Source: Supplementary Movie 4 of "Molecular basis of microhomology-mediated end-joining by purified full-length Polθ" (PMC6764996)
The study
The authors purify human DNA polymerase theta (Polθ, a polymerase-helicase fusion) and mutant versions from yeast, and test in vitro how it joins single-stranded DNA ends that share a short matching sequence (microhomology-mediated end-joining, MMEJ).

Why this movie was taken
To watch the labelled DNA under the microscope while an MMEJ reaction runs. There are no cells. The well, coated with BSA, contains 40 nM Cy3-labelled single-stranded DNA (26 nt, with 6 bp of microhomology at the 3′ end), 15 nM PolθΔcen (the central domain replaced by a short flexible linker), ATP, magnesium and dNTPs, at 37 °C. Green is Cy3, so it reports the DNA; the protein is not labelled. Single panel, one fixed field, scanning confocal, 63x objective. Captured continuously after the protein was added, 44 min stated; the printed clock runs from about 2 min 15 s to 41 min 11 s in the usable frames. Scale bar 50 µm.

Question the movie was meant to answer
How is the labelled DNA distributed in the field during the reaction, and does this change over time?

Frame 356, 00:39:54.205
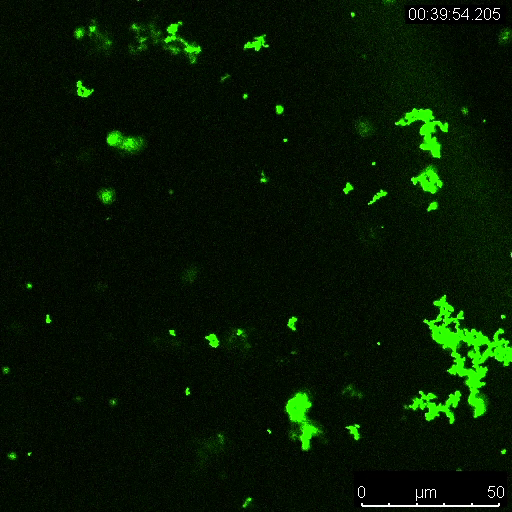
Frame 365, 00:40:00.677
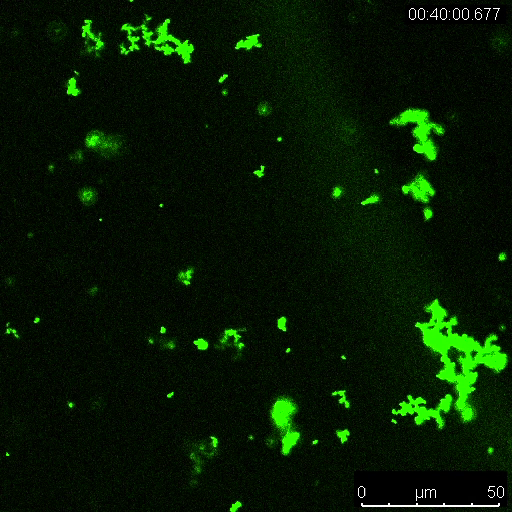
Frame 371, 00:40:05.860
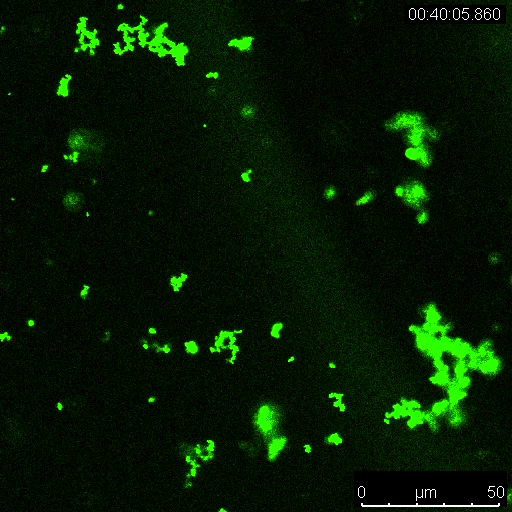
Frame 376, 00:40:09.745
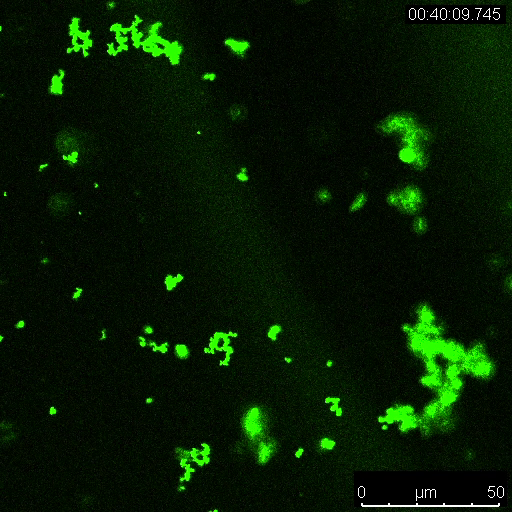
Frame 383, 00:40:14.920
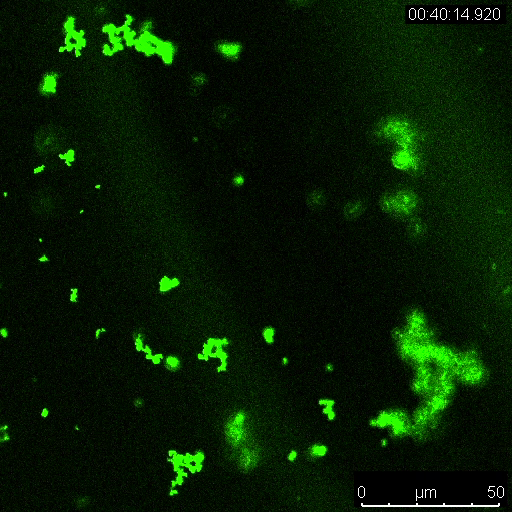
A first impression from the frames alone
Late assemblies look like hierarchical, open scaffolds built from strands as wide as the early specks. The frames show branched bodies spanning up to about 45 µm that resolve into kinked strands about 1-2 µm thick with open gaps. That thickness is close to the size of specks seen from 2 min, and beaded chains of similar width appear at 14 min. In other colloids, particles that stick irreversibly on contact build such sparse branched bodies. My inference is a two-stage process: Polθ and DNA first form a speck of preferred size, then specks stick without merging. A preferred speck size would itself need explaining. Image saturation and optical blur limit the strand width, so the match could be partly optical.

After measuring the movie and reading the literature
Branched DNA–enzyme clumps; matching strand width unproven
By 40 minutes in one recorded well, the repair enzyme Polθ and its labelled DNA form open, branched clumps, the largest about 45 µm across, as the paper already shows, but these images cannot tell whether the clumps are chains of equal-sized specks.

Two tests decide this finding. The size test went against it and the width test cannot answer it; two-colour mixing, z-stacks and super-resolution do not exist here.

The movie shows purified PolθΔcen gathering Cy3-labelled DNA into clumps. At 40 min one body of about 45 µm has holes and fills its outline poorly (solidity 0.42-0.58); smaller open bodies accompany it (14 detections in 3 frames). The branched shape is real. Its dimension in saturated frames, about 1.6, matches three of three simulated three-dimensional cluster-cluster aggregates, but ridge masks of the same body give 1.51, below them, and no rival growth model was simulated. The dimension does not identify a mechanism.

The claim that strands are built from specks of one size is not supported. Strands read 1.2 µm and specks 0.8-0.9 µm, but synthetic strands from 0.2 to 1.5 µm read 0.8-1.2 µm, so the ruler shows neither match nor mismatch. Among 1467 speck detections at 2-3 min there is no size peak, and speck width later rises. Irregular chains already exist at about 2 min.

Nor is this one structure growing. Objects stream early and drift slowly late, a 24 min gap precedes the last segment, background rises, object count does not fall after 7 min, and shape becomes more compact before it opens. Settling may select large bodies. Focus changes too: the top chain blurs and its pattern returns, while the largest network's does not match.

The best reading is that clusters of many sizes stick without relaxing into spheres. The direct support is one joining event, chosen by the authors and seen over seconds; whether sticking is irreversible is untested. The authors already say this: fusion, irregular shape, gel-like 'extended percolating networks', with the 39:54 view in Fig. 6m and the same argument in review. Their model makes branched strands at nanometre scale.

One unreported contrast remains, weakly. Movie 2 (room temperature, more DNA) has rounder matched-size clumps than Movie 4 at 2-3 min, and than Movie 4 at 14 and 40 min or Movie 3. At 7-9 min, where times match best, there is no difference (p=0.38). Protamine makes droplets with single-stranded and networks with double-stranded DNA, but here temperature, DNA and amount all differ, DNA labelling is ambiguous, and there is one well each. Unsaturated imaging with microhomology and temperature varied separately would decide it.

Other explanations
1. Two-stage assembly from specks of a preferred size (first reader). For: apparent widths overlap, beaded look. Against: no size peak, speck width rises with time, early bodies already irregular. The width ruler says nothing either way. Not excluded below the optical limit. 0.08.

2. Branching intrinsic at molecular scale: the paper's dumbbell model and EM images show branched complexes in 125-750 nm fields; the micron body could be the same process extended. Not separable here and may coexist. 0.15 as main cause.

3. Settling: large bodies collect near the well bottom and the 40 min view selects them. For: slow drift, raised background, sweeping diffuse band, object count flat after 7 min. Against: does not itself make branches. Not tested (no z-stack). 0.08 as main cause of the apparent change.

4. Optical artefact (clipping, aberrated focus). For: fine strands return after blur in the top chain. Against: outline and holes persist across frames 356-376. May explain width, not topology. 0.04.

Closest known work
Nearest: PMC6764996 (source; opened): same bodies, same gel/percolating-network reading. What is left as new here is small: a projected dimension for one body, and a negative calibration showing the movie cannot measure unit size.

PMC12490016 (opened at passages): protamine with ssDNA gives droplets that fuse, with dsDNA aggregated clusters and 3D networks, with hairpin-forming DNA both. Same compact-versus-network contrast; differs in protein, no end joining, micromolar amounts.

PMC8811844 (opened at passages): FUS LC condensates with temperature-dependent arrested coalescence; differs in being a disordered protein without DNA, arrested in the cold.

PMC9654039 (opened at passages): FUS microphases seeded by nucleic acids; no branched scaffold found in those passages.

PMC11089502, PMC4725996 (abstract openings only): colloidal cluster aggregation and tunable fractality.

PMC10104779 (abstract opening only): condensate sizes exponential, aggregates power-law; not tested here.

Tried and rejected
First strand-width measure with a global base: 15-47% of profiles resolved, medians 2.4-3.0 µm, replaced. Gaussian-fit version returned no output. Half-prominence measure calibrated and unable to separate true widths, so neither match nor mismatch is claimed. Its 7-9 min speck count (n=2926, 15% resolved) is anomalous; a blank frame in that range is a possible cause, not checked. Fractal dimension as proof of mechanism: rejected; one saturated body, under a decade of range, ridge masks disagree (1.51), no alternative growth model simulated. Late strands of the largest network as a second view of the same strands: rejected, correlation barely above decoy. Local drift differences: too noisy under focus change. Smooth growth by falling count: rejected after 7 min.

